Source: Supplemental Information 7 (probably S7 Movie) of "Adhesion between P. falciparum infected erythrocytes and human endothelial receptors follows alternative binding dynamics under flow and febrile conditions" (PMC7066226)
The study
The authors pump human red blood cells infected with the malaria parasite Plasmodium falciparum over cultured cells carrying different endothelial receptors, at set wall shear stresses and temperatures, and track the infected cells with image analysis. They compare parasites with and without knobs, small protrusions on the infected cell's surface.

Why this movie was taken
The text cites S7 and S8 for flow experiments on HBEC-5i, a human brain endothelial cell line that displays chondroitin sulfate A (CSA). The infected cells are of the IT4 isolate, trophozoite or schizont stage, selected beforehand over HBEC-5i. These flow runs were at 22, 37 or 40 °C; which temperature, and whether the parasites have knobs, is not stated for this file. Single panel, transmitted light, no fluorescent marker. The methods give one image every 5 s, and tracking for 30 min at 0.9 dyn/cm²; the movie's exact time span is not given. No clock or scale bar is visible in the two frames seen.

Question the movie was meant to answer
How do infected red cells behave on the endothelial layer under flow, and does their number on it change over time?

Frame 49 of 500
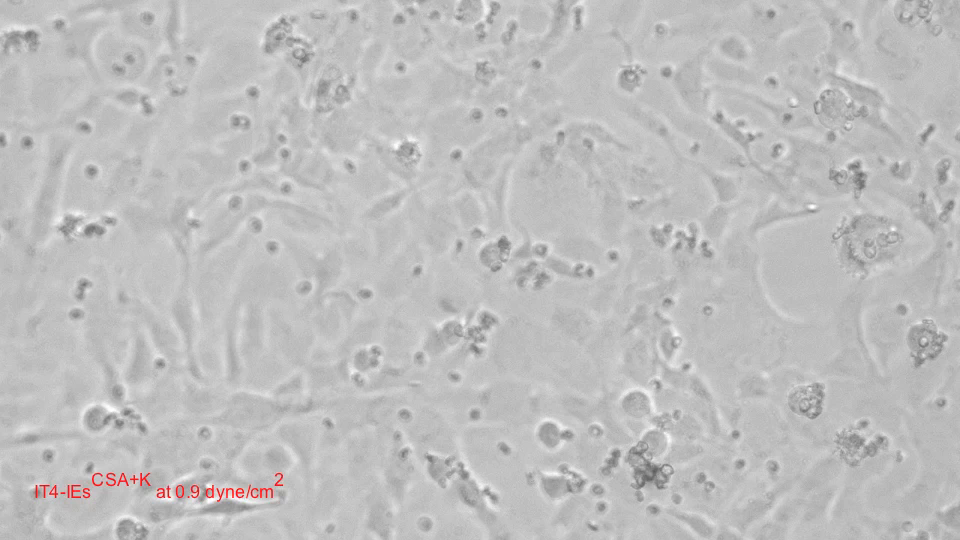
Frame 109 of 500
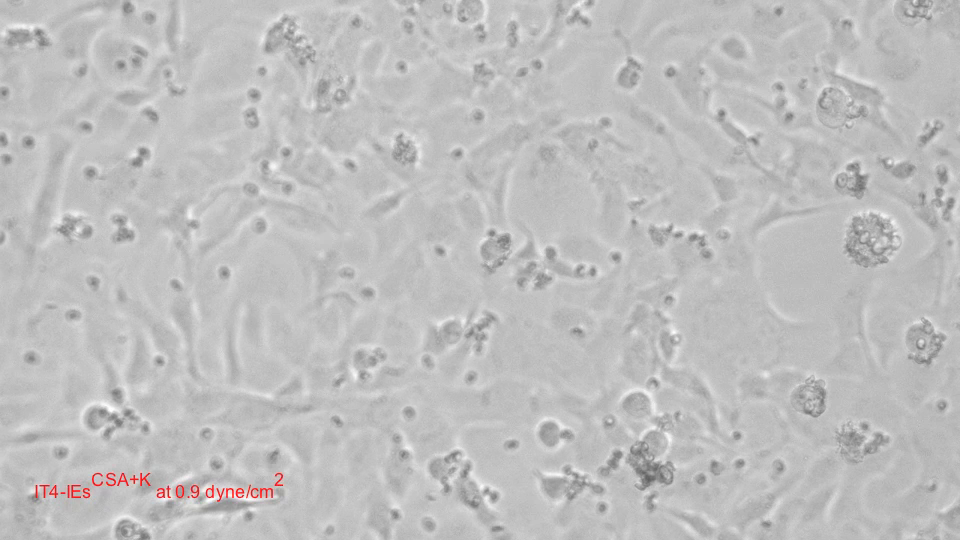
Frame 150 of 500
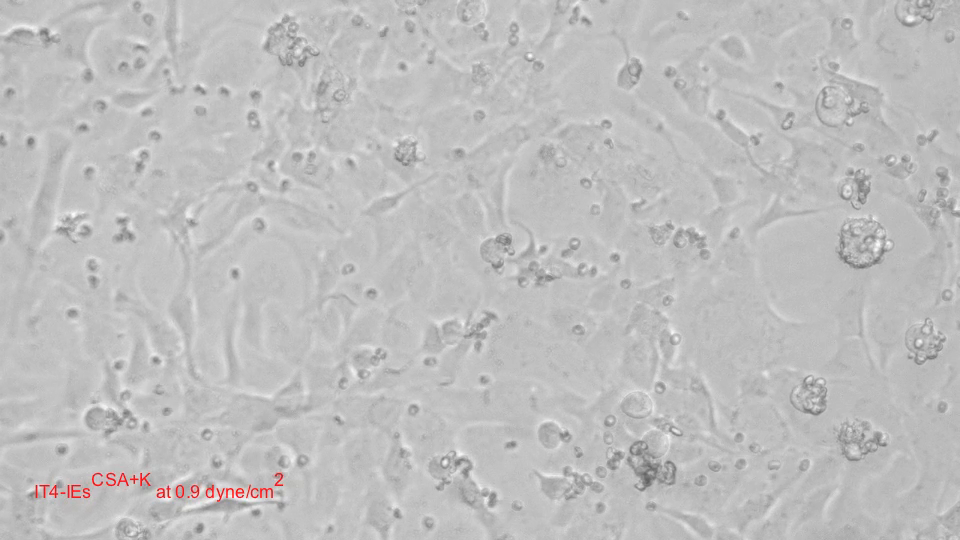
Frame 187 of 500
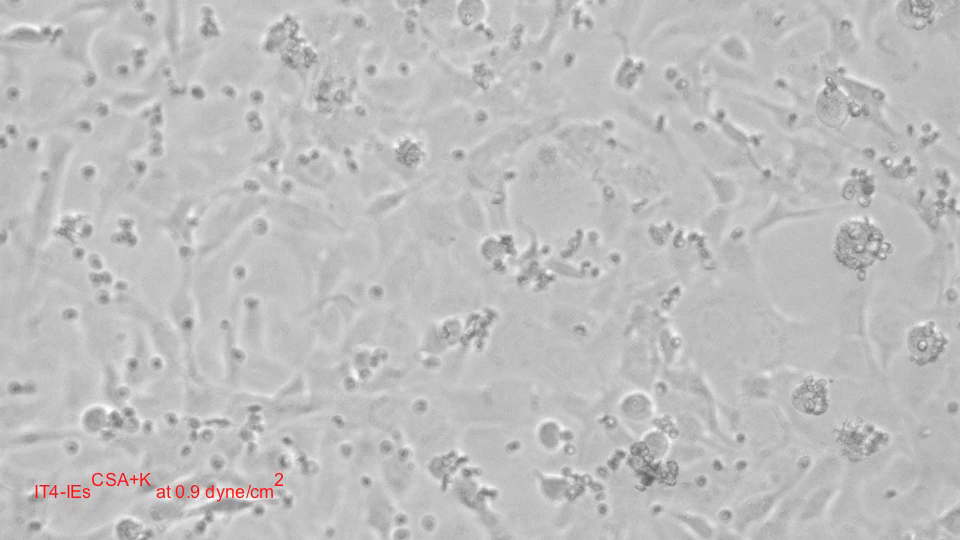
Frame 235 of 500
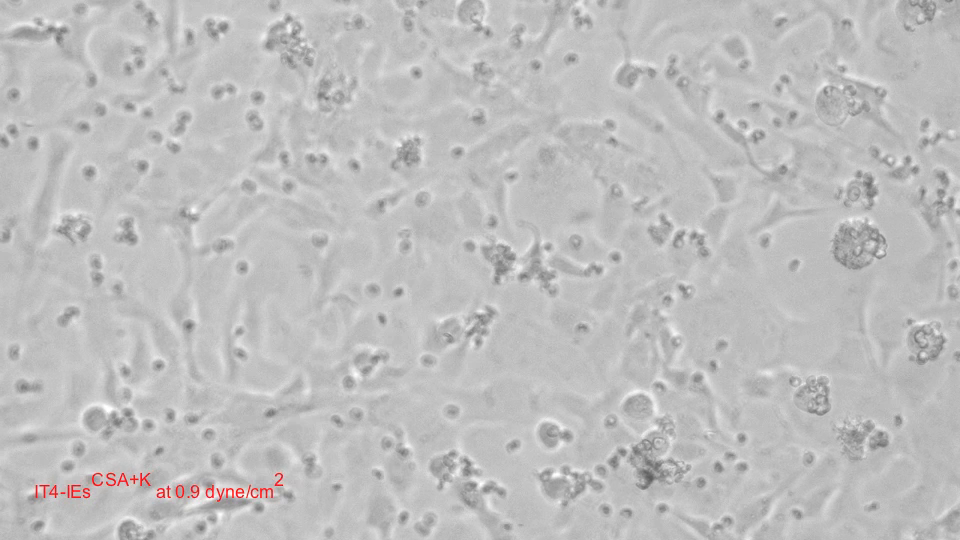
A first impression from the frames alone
The collapsed, blebbing endothelial cell moves upstream, against the flow, by roughly half its own diameter. Seen: after the abrupt collapse the body lies farther downstream at frame 58 than at 49. It then shifts steadily upstream through frames 72, 86, 100, 115, 143 and 200, and stays near its final place. Its upstream edge advances too, so shrinkage alone does not explain the shift. The nearby beaded endothelial cell moves slightly the other way, so this is not field drift. The drifting aggregate and rolling clumps show that flow runs the opposite way. Known: rounded cells often keep retraction fibres under actomyosin tension. Inference: a thin tether, perhaps to the pointed neighbour at the gap's upper edge or to old adhesion sites, reels the cell in against drag. The notes describe this cell only as anchored. Positions were judged by eye from contact sheets.

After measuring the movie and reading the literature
Collapsing vessel cell snaps downstream, then recoils upstream
One cell of the vessel-like layer suddenly lets go on its upstream side, snaps downstream into a blebbing ball, and then over several minutes glides back upstream along nearly the same path for about half the distance, as if something still held it.

The movie shows infected red cells flowing over a brain endothelial layer. Around frames 42-58 one spread endothelial cell collapses into a blebbing ball. The first reader noticed that the ball then moves upstream. In this one cell it does; in the only other collapse I could compare, it does not.

Texture inside the cell glides left by 28.9 ± 0.3 px, about half of its final 56 px width, then stops. Both edges move, so shrinkage cannot explain it. The field is steady to about 1.5 px; of 318 tiles, the only shifts of 20 px or more upstream lie on this cell, while two other places moved 6-7 px. Pooled over the movie, passing cells move right, so left is against the flow. If each distinct image is 5 s apart, the glide's time constant is about four minutes, though one exponential is only a rough description.

The first reader left out what came just before. The same features had snapped 53 px downstream and 18 px up as the upstream margin let go. The glide undoes about half of this and stays within 3.6 px of that line. So this is overshoot and partial return, more than a cell reeled toward a neighbour; the return heads slightly away from the neighbour's tip.

That path is seen. The cause is not tested. My reading is that the hold failed in sequence, upstream margin first and downstream later, and that attachments left in the old footprint drew the body back. Passive righting over a basal anchor would look the same. A fall in flow after the snap is not excluded directly: too few cells could be linked in that window. Unmoved neighbours and unchanged streak shapes speak against it. No tether was seen, but my filter missed faint synthetic ones, so that says nothing. Death, actomyosin force and any role of the parasites are untested.

In the knobless movie a second cell pulled in from both sides and stayed put. This fits the idea that uneven release matters, but also shows that the recoil is not general.

The text does not mention the event. Fig 6B appears to draw this cell's path among infected-cell trajectories (by hand). Uneven release that translates a rounding cell is known, as are fibres tying rounded cells to their footprint. What is left is the return under flow, in one cell.

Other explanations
Passive rounding or tipping upright over a basal anchor, no active pull (about 20%): outline area shrinks during the glide; predicts the same re-centring; a side view would separate them. Fall in flow after frame 58, releasing drag (about 10%): not excluded directly, because blob links are too few in that window; streak shape of passing cells is about constant (90th percentile aspect 2.0, 1.85, 1.88, 1.89), transient-object counts never fall to zero, and neighbouring beads neither moved downstream in the snap nor rebounded, though they may be held more firmly. Tether to the pointed neighbour at the gap's upper edge (about 5%): return heads slightly down, away from the tip near (755,225). Absence of a visible fibre does not count: a synthetic line was not detected until it was 8 grey levels deep, and not even then in frames 101-120. Active crawling (about 3%): decelerates to a stop, no lamellipod noticed. Shrinkage alone: excluded, upstream edge advances about 27 px. Drift or spliced frames: excluded; duplicates only stretch time.

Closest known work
Nearest, opened in passages: PMC4157833, trypsin de-adhesion of fibroblasts; tens of seconds; it cites work showing that asymmetric bond strength or distribution makes a rounding cell translate. Same: uneven release translates a contracting cell. Left as new: a second, opposite movement back along the path, under flow and without enzyme. PMC10165398 (opened, passages): partial adhesion loss triggers actomyosin-driven rounding that leaves retraction fibres, whose adhesions can slip; HeLa, no flow, no return described in the passages read. PMC7614879 (opened, passages): retraction fibres tie rounded mitotic cells to the interphase footprint; mitosis, no collapse. PMC4798962 (abstract only): living endothelial cells migrate against flow, an active process. Malaria-endothelium papers: not opened; abstracts shown do not mention it.

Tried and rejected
Field drift, shrinkage alone, duplicated frames, misread flow direction. Uninformative: tether filter with synthetic lines, dominated by gap edges; blob links by short window; all-blob displacement correlation; small-region phase correlation near the right border, wild values. Segmentation in frames 52-66 merges the cell with objects to its upper right, so its right edge and centroid there were not used; local edge profiles are broken by passing cells in several frames. Texture-onset scan for more collapses mixes in arriving infected cells.

